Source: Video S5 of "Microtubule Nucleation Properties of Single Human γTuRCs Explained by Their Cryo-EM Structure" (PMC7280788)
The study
The authors purify the human γ-tubulin ring complex (γTuRC, a microtubule nucleator) from HeLa Kyoto cells, attach it to glass through biotin and NeutrAvidin, and film individual microtubules by TIRF microscopy; they also study the structure of the complex. No cells are present in this assay.

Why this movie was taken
It belongs to a series in which the tubulin concentration is changed while the γTuRC used for immobilization is kept at 373 pM. Three fields are shown side by side: 7.5 µM (left), 12.5 µM (middle) and 20 µM tubulin (right; its label may become hard to read). The greyscale signal is pig brain tubulin, a small fraction of which carries the fluorophore CF640R; the mBFP tag on γTuRC is not shown. TIRF detects fluorescence close to the glass. The printed clock runs from 00:00 to 20:00 (min:s); zero is 2 min after the sample was placed at 33°C. Shown frames are about 40 s apart (estimated from the frame count). Scale bar 20 µm.

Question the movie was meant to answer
How, if at all, do the number and growth of microtubules on a γTuRC-coated surface depend on tubulin concentration over time?

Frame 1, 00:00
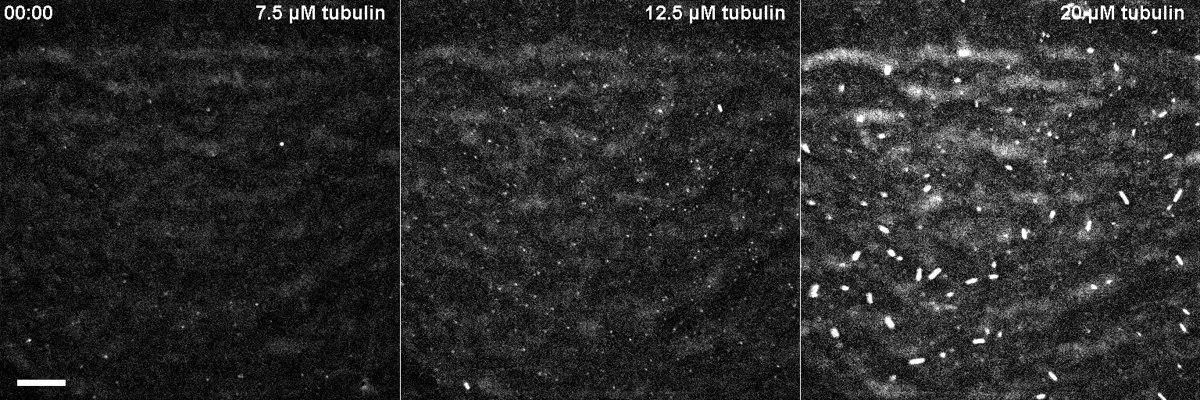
ΓTuRC is a cone-shaped ring complex whose γ-tubulins offer a template onto which αβ-tubulin dimers can assemble. Here the purified human complex is tethered to glass, so a microtubule it starts should stay anchored at its minus end while GTP-tubulin adds at the free plus end. Known work shows that the first steps are the hard part: several dimers must gather on the template before growth outpaces loss, so nucleation usually rises more steeply with tubulin concentration than elongation does. With the γTuRC input held constant, the three fields test how tubulin supply sets both processes.

After 2 min of warming, the 20 µM reaction has already passed that barrier many times: dozens of short microtubules lie scattered in many orientations, the longest about 5–6 µm. Their range of lengths suggests staggered starts, although pauses or different growth rates could contribute. At 12.5 µM only one or two short rods stand out among faint specks, which may be very young microtubules or adsorbed tubulin; at 7.5 µM no clear filament is visible. The diffuse haze comes from labelled tubulin that is not in filaments. Because the γTuRC tag is not shown, this frame cannot prove that each microtubule grew from a complex.

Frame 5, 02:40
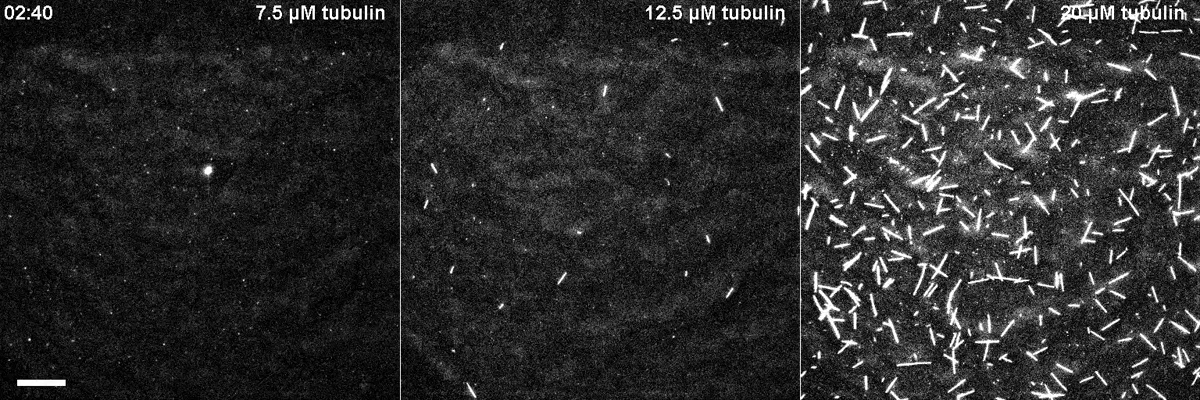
At 20 µM, nucleation and elongation now run side by side: new microtubules keep appearing while older ones lengthen, so the population rises from dozens to roughly 250–300 and the older filaments reach about 7–10 µm. Growing ends typically advance 2–3 µm/min, with a median near 2.5. In most followable filaments the other end stays put, as expected for a γTuRC-capped minus end and a free plus end, although the complex itself is not shown. Continued new starts strengthen the staggered-start reading, and unused complexes probably still supply them.

At 12.5 µM, only about 15–20 short microtubules have formed, and one present from the start has grown only to about 6–7 µm; typical growth is near 1.3 µm/min. Number therefore differs between these fields far more than growth rate does, fitting a cooperative nucleation barrier. Most early specks at 12.5 µM vanished without elongating, so they were probably not established young microtubules. At 7.5 µM there is still no clear filament; the round bright spot is probably an aggregate.

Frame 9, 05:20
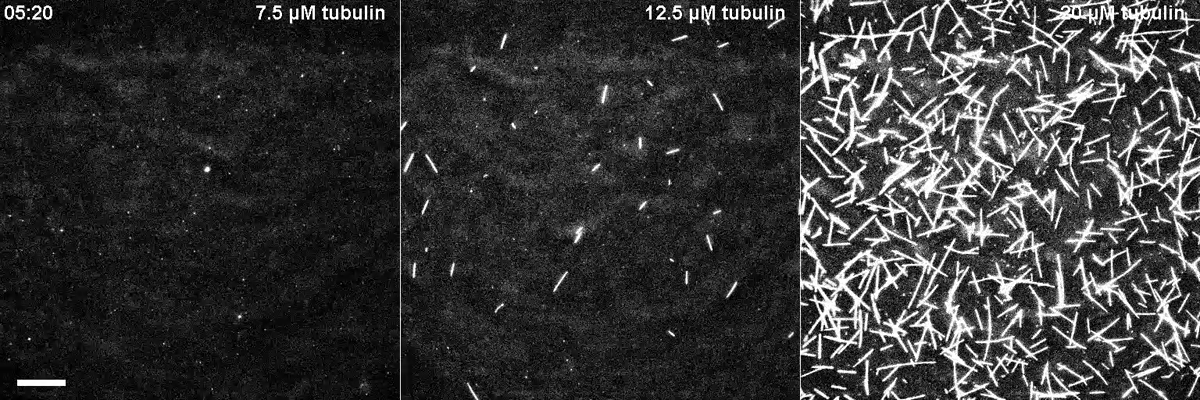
At 20 µM, nucleation continues without an obvious halt, so new short microtubules fill gaps while established ones lengthen. The visible population has roughly doubled, though crossings make the count a minimum, and many filaments now exceed 10 µm. Typical growth stays near 2.5 µm/min with no clear shortening, so neither free tubulin nor usable γTuRC yet looks clearly limiting; GTP-tubulin probably still maintains a stabilizing GTP cap at the plus ends. The longest filament, about 25 µm, is unlike most: both its ends advance, one near 3 µm/min and the other near 1 µm/min. A faster plus end and an uncapped, slower minus end would explain this, so it probably formed in solution and landed.

At 12.5 µM, the 15–20 microtubules have become about 30–35. Most earlier ones persist and lengthen by about 1–1.5 µm/min, the longest to about 10 µm. Growth is thus only about twofold slower than at 20 µM, while number is at least tenfold lower, strengthening the case for a cooperative nucleation barrier.

At 7.5 µM, still no filament appears; the bright spot has dimmed without elongating, consistent with an aggregate. With Xenopus γTuRC, ready-made seeds elongate readily at 7 µM tubulin while nucleation is minimal [PMC7338055], so starting is probably what fails here.

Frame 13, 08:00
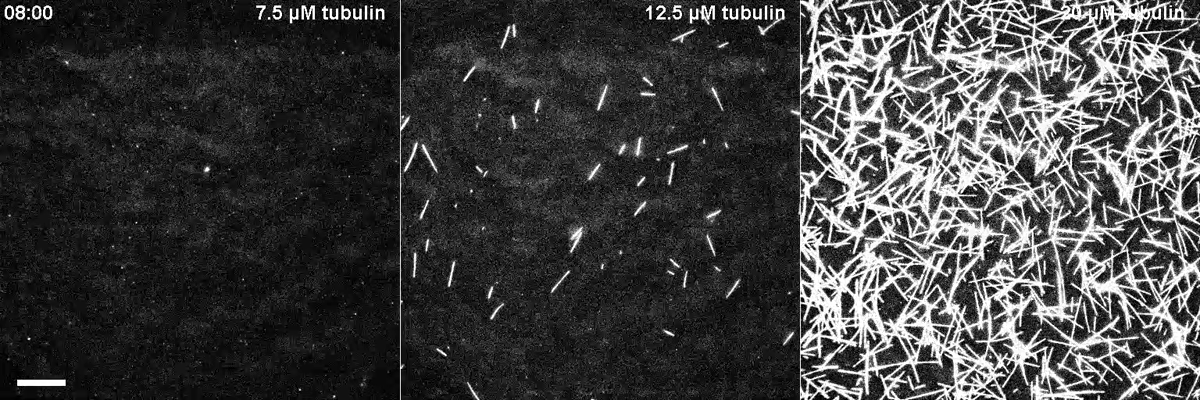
At 20 µM, the network thickens by both routes: anchored microtubules keep elongating, and many new short ones appear in the remaining gaps. Until about 06:00 the starts per open area stay similar to earlier; after that, crossings hide too many to judge whether nucleation slows. No wave of shortening appears, so GTP-tubulin is probably not yet depleted enough to stop plus-end growth. Several compact foci now radiate many filaments like small asters, and their arms multiply through this interval. Repeated starts from one spot suggest clustered γTuRC or a tubulin aggregate that nucleates; chance overlap could explain the sparser fans.

At 12.5 µM, nucleation stays slow but continuous: the population rises from about 30–35 to roughly 50, with young microtubules appearing at scattered sites. Growth is uneven; some filaments gain 3–5 µm while others barely lengthen, perhaps from pauses, brief shrinkage between frames, or tips leaving the TIRF layer. Most persist, so steady initiation builds the population.

At 7.5 µM, 8 min of observation have still produced no clear filament, so this supply remains below what measurable nucleation needs on this timescale.

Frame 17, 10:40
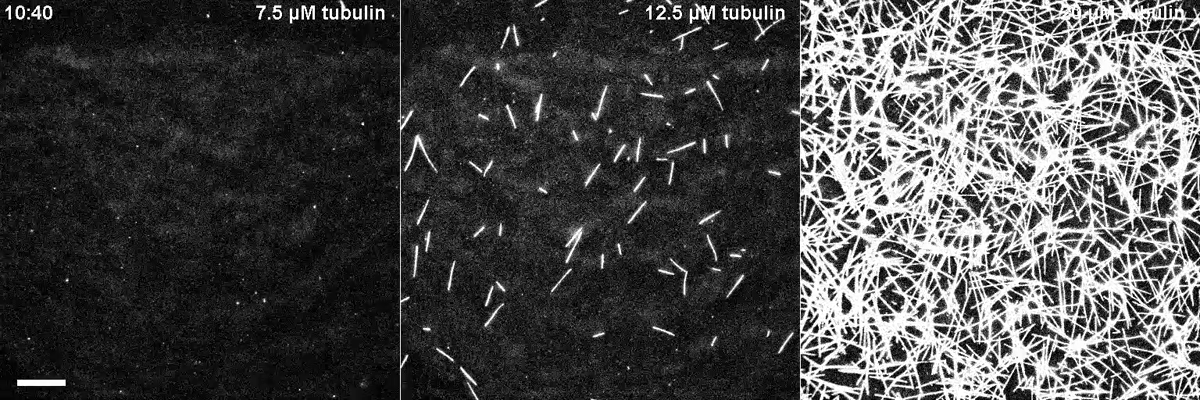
At 12.5 µM, initiation is still feeding the population: short new microtubules appear at scattered sites while nearly all earlier ones persist, raising the count from about 50 to roughly 75–80. Nucleation has not faded, so usable γTuRC and tubulin both remain. Plus-end growth stays typically near 1.3 µm/min but is uneven: several young filaments gain 4–6 µm while some older neighbours add only 1–2 µm. Because they share one tubulin pool, depletion alone cannot explain the slow ones. One young filament gives a visible reason: it loses about 3 µm from one end between 08:00 and 08:40, leaving a stub that grows again. This fits dynamic instability at the plus end, probably a lost GTP cap followed by rescue; pauses or tips leaving the TIRF layer may slow others.

At 20 µM, extending microtubules cross and fill much of the remaining open surface. No wave of shortening appears, so polymer probably still gains mass overall. Overlap and saturated signal now make new starts and total mass unreliable to judge.

At 7.5 µM, the bright spot has left its place without elongating, and only isolated specks remain; nucleation still fails.

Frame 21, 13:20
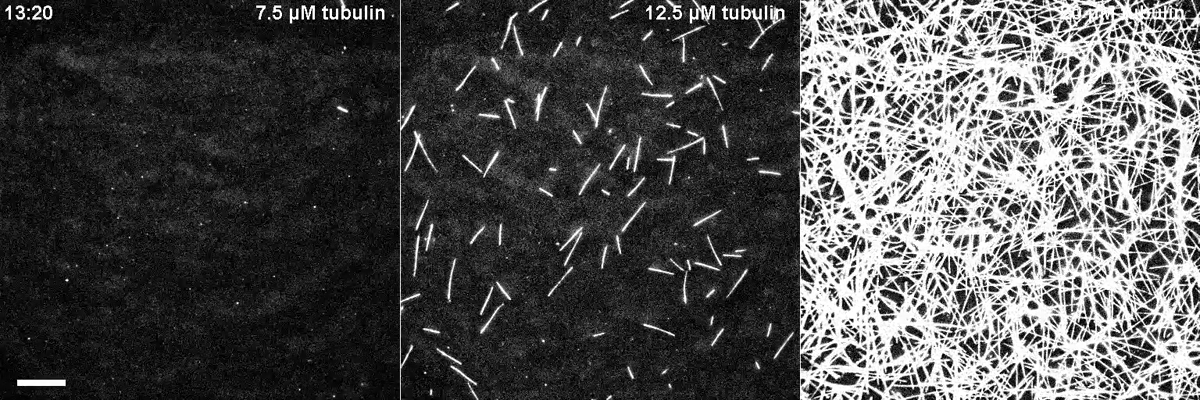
At 12.5 µM, nucleation and growth continue together: the population rises from about 75–80 to roughly 100, new short microtubules start in open areas, and nearly all older ones persist. Typical growth is still near 1.3 µm/min, so free tubulin has not visibly fallen. Dynamic instability interrupts a few filaments: one loses about 3 µm between 12:00 and 12:40 and then regrows, and another shrinks by about 5 µm to a short stub between 12:40 and 13:20. Starts have not clearly slowed after 13 min, so at this concentration the slow assembly step on γTuRC, rather than a shortage of complexes, probably still sets the pace.

At 7.5 µM, the first filament-like object appears, between 11:20 and 12:00. It is already about 4 µm long and then scarcely lengthens. Growing in place would require a rate above that seen at 20 µM, so it more likely landed from solution as a preformed filament or elongated aggregate; a rare γTuRC start cannot be excluded.

At 20 µM, extending microtubules keep crossing and subdividing the gaps, with no wave of shortening. Polymer still appears to accumulate, but saturation and overlap hide its rate and any new starts.

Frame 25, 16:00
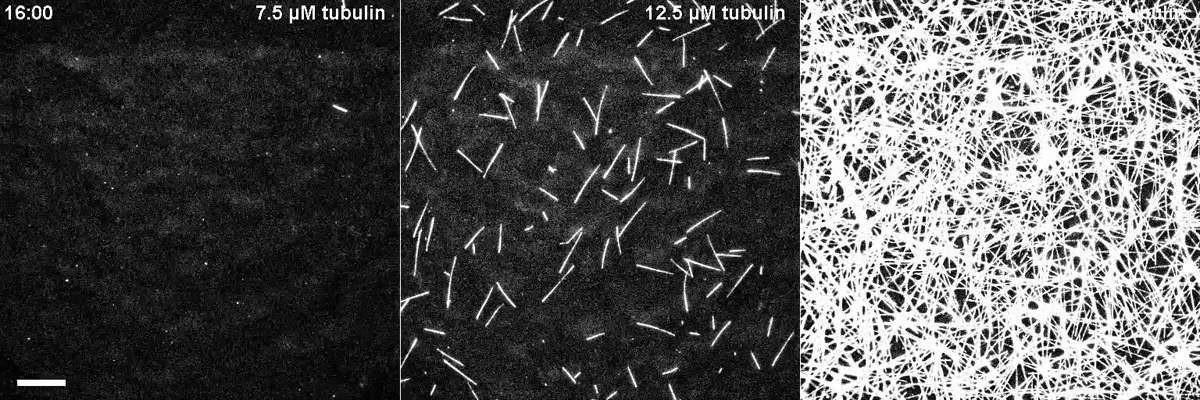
At 7.5 µM, the isolated filament now behaves more like a true microtubule: one end advances by about 1.5–2 µm while the other stays roughly in place, around 0.6–0.7 µm/min. This weakens the earlier aggregate reading, though not the possibility that it landed preformed. If it is a microtubule, tubulin at this concentration can still extend a plus end, while almost no new filaments start, so nucleation is the main block.

At 12.5 µM, scattered short microtubules keep appearing, raising the count from about 100 to roughly 120, and typical growth remains near 1.3 µm/min. Several established filaments now undergo catastrophe: between 15:20 and 16:00 at least four lose about 4–5 µm from one end while their neighbours lengthen. A local loss of the GTP cap explains this better than a shortage of tubulin. The filaments shorten rather than disappear, so steady initiation still builds the population.

At 20 µM, added filaments subdivide the remaining gaps without widespread shortening. A few filaments in these gaps now look hooked, perhaps because growing ends push against neighbours and buckle. Crowding and saturation still hide whether growth or nucleation is slowing.

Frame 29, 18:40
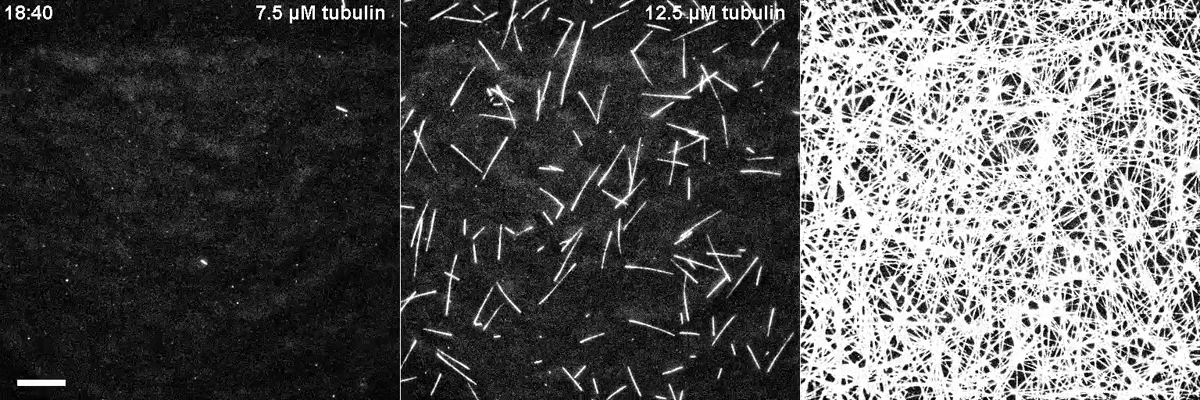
At 7.5 µM, nucleation remains very rare, but a second filament-like object now appears. A speck already on the glass at 16:00 extends into a rod about 2–3 µm long, near 0.7–1 µm/min, with its other end fixed. Growth from a fixed spot fits a rare γTuRC start better than landing, though the complex is not shown. The earlier filament abruptly loses about 2 µm from its growing end between 16:40 and 17:20, then slowly regrows there. This fits catastrophe and rescue, and makes its identity as a dynamic microtubule more likely.

At 12.5 µM, scattered short microtubules still appear, bringing the count to roughly 140. At least five established filaments lose about 4–7 µm from one end within 40 s, and most begin to regrow, as dynamic instability predicts. Not every addition is a surface start: a filament some 30 µm long appears between 16:40 and 17:20, far too fast for elongation, so it probably landed from solution or settled into the TIRF layer. A compact bright cluster meanwhile extends filament from opposite sides, so it may be landed material or several adjacent starts. Filament counts therefore slightly overestimate γTuRC nucleation.

At 20 µM, the remaining gaps keep narrowing without widespread shortening; saturation hides the rate.

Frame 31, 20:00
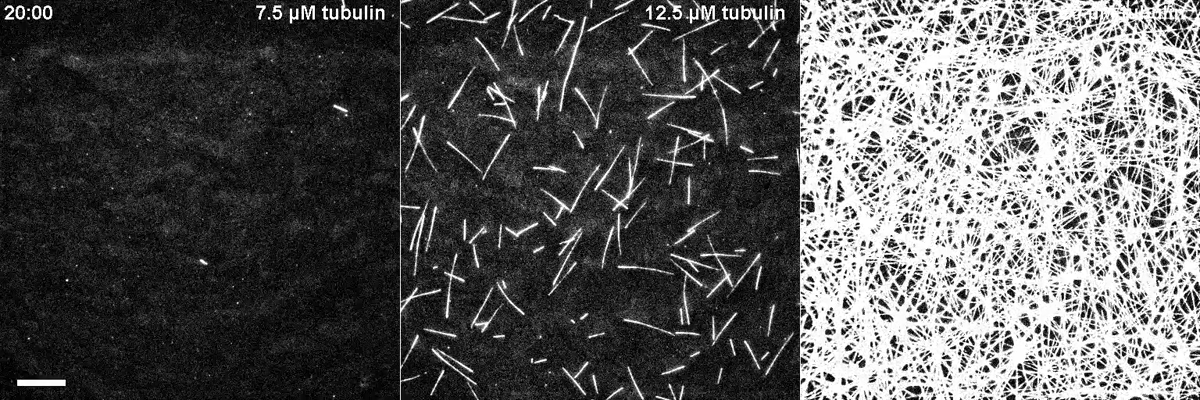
At 12.5 µM, dynamic instability becomes more conspicuous, while scattered short microtubules still appear and the population reaches roughly 150. One long filament loses about 5 µm from one end between 18:40 and 19:20, then regains 1–2 µm. In the last 40 s at least four others shorten by about 4–6 µm. Such fast, one-sided losses fit plus ends losing their GTP cap. Most neighbours keep lengthening near 1.3 µm/min, so this is not general tubulin depletion; the population is older and larger, so more filaments are available to undergo catastrophe at once.

At 7.5 µM, the earlier filament extends by a further 1–1.5 µm at the end that had shortened, more than recovering its loss; the second rod gains only about 0.5 µm and no third filament appears. Here elongation is possible while starting remains exceptional.

At 20 µM, the dense network persists and its gaps still narrow slightly. From 7.5 to 20 µM, filament number therefore changes from almost none to uncountable, while growth rates differ only severalfold, consistent with cooperative assembly on γTuRC limiting nucleation.

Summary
ΓTuRC on glass offers a template for αβ-tubulin. Starting a microtubule requires several dimers to assemble there before loss wins; afterwards, GTP-tubulin extends the free plus end. At 20 µM, dozens of short microtubules already existed at 00:00. They reached roughly 250–300 by 02:40 and about twice that by 05:20, most growing from one end at around 2.5 µm/min; by 10:40 overlap and saturation hid further starts. At 12.5 µM, two rods at 00:00 became 15–20 by 02:40, 30–35 by 05:20, about 75–80 by 10:40, 120 by 16:00 and roughly 150 by 20:00. Their typical growth stayed near 1.3 µm/min throughout. Most persisted, but one-ended losses of about 3–7 µm, often followed by regrowth, appeared from 08:40 and became frequent after 15:20, as in dynamic instability. At 7.5 µM, no clear filament appeared until 11:20–12:00; a second emerged from a fixed speck by 18:40. Both elongated at about 0.6–0.9 µm/min, and the first also lost about 2 µm once and regrew, so initiation was the main block.

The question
Both number and growth increase with tubulin concentration, but number far more steeply. From 12.5 to 20 µM, tubulin rises 1.6-fold and growth about twofold, while the count at 02:40 rises about fifteenfold; 7.5 µM still had none. At 20:00 the fields held two, about 150 and an uncountable network. This fits cooperative nucleation on γTuRC; with Xenopus γTuRC, nucleation depends on roughly the fourth power of tubulin concentration while growth is linear [PMC7338055]. The movie answers clearly for the ranking, but only partly for exact rates and mechanism: 20 µM saturates, 7.5 µM offers two filaments, each concentration has one field, and neither γTuRC nor a γTuRC-free control is shown. A companion movie at 15 µM helps: about 67 filaments at 02:40 with 373 pM γTuRC but only about 8 with 47 pM, so most surface filaments probably depend on the complex. Frames 00:00–05:20 best compare the two higher concentrations; 10:40–20:00 show 7.5 versus 12.5 µM.

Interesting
First, at 12.5 µM the count rose nearly steadily, by about 7–8 per minute between 02:40 and 16:00, yet stayed well below the several hundred reached at 20 µM by 05:20. Most potentially active complexes may therefore stay idle at 12.5 µM. Confidence is moderate, because surface density may differ and some filaments start without γTuRC: one at 20 µM grew from both ends, and one of about 30 µm arrived at once at 12.5 µM. Imaging mBFP-γTuRC, adding a no-γTuRC control, then raising tubulin in the same chamber would test this.

Second, neighbours sharing one tubulin pool grew unequally, and over a dozen at 12.5 µM shortened abruptly, mostly late. Catastrophe and regrowth explain these (fairly sure); pauses or tips leaving the TIRF layer may explain slower ones. The late rise could reflect ageing plus ends or simply more filaments at risk. Faster imaging with kymographs, plus a GTP-cap reporter such as EB1, would separate these.

Third, at 20 µM several compact foci radiate growing numbers of filaments like small asters (05:20–08:00), and pairs meet at V-shaped points at 12.5 µM. The foci could be clustered γTuRCs or nucleating aggregates (moderate confidence that they are real); the V-shapes could be chance crossings. Co-imaging γTuRC and comparing origin spacing with random simulations would decide.

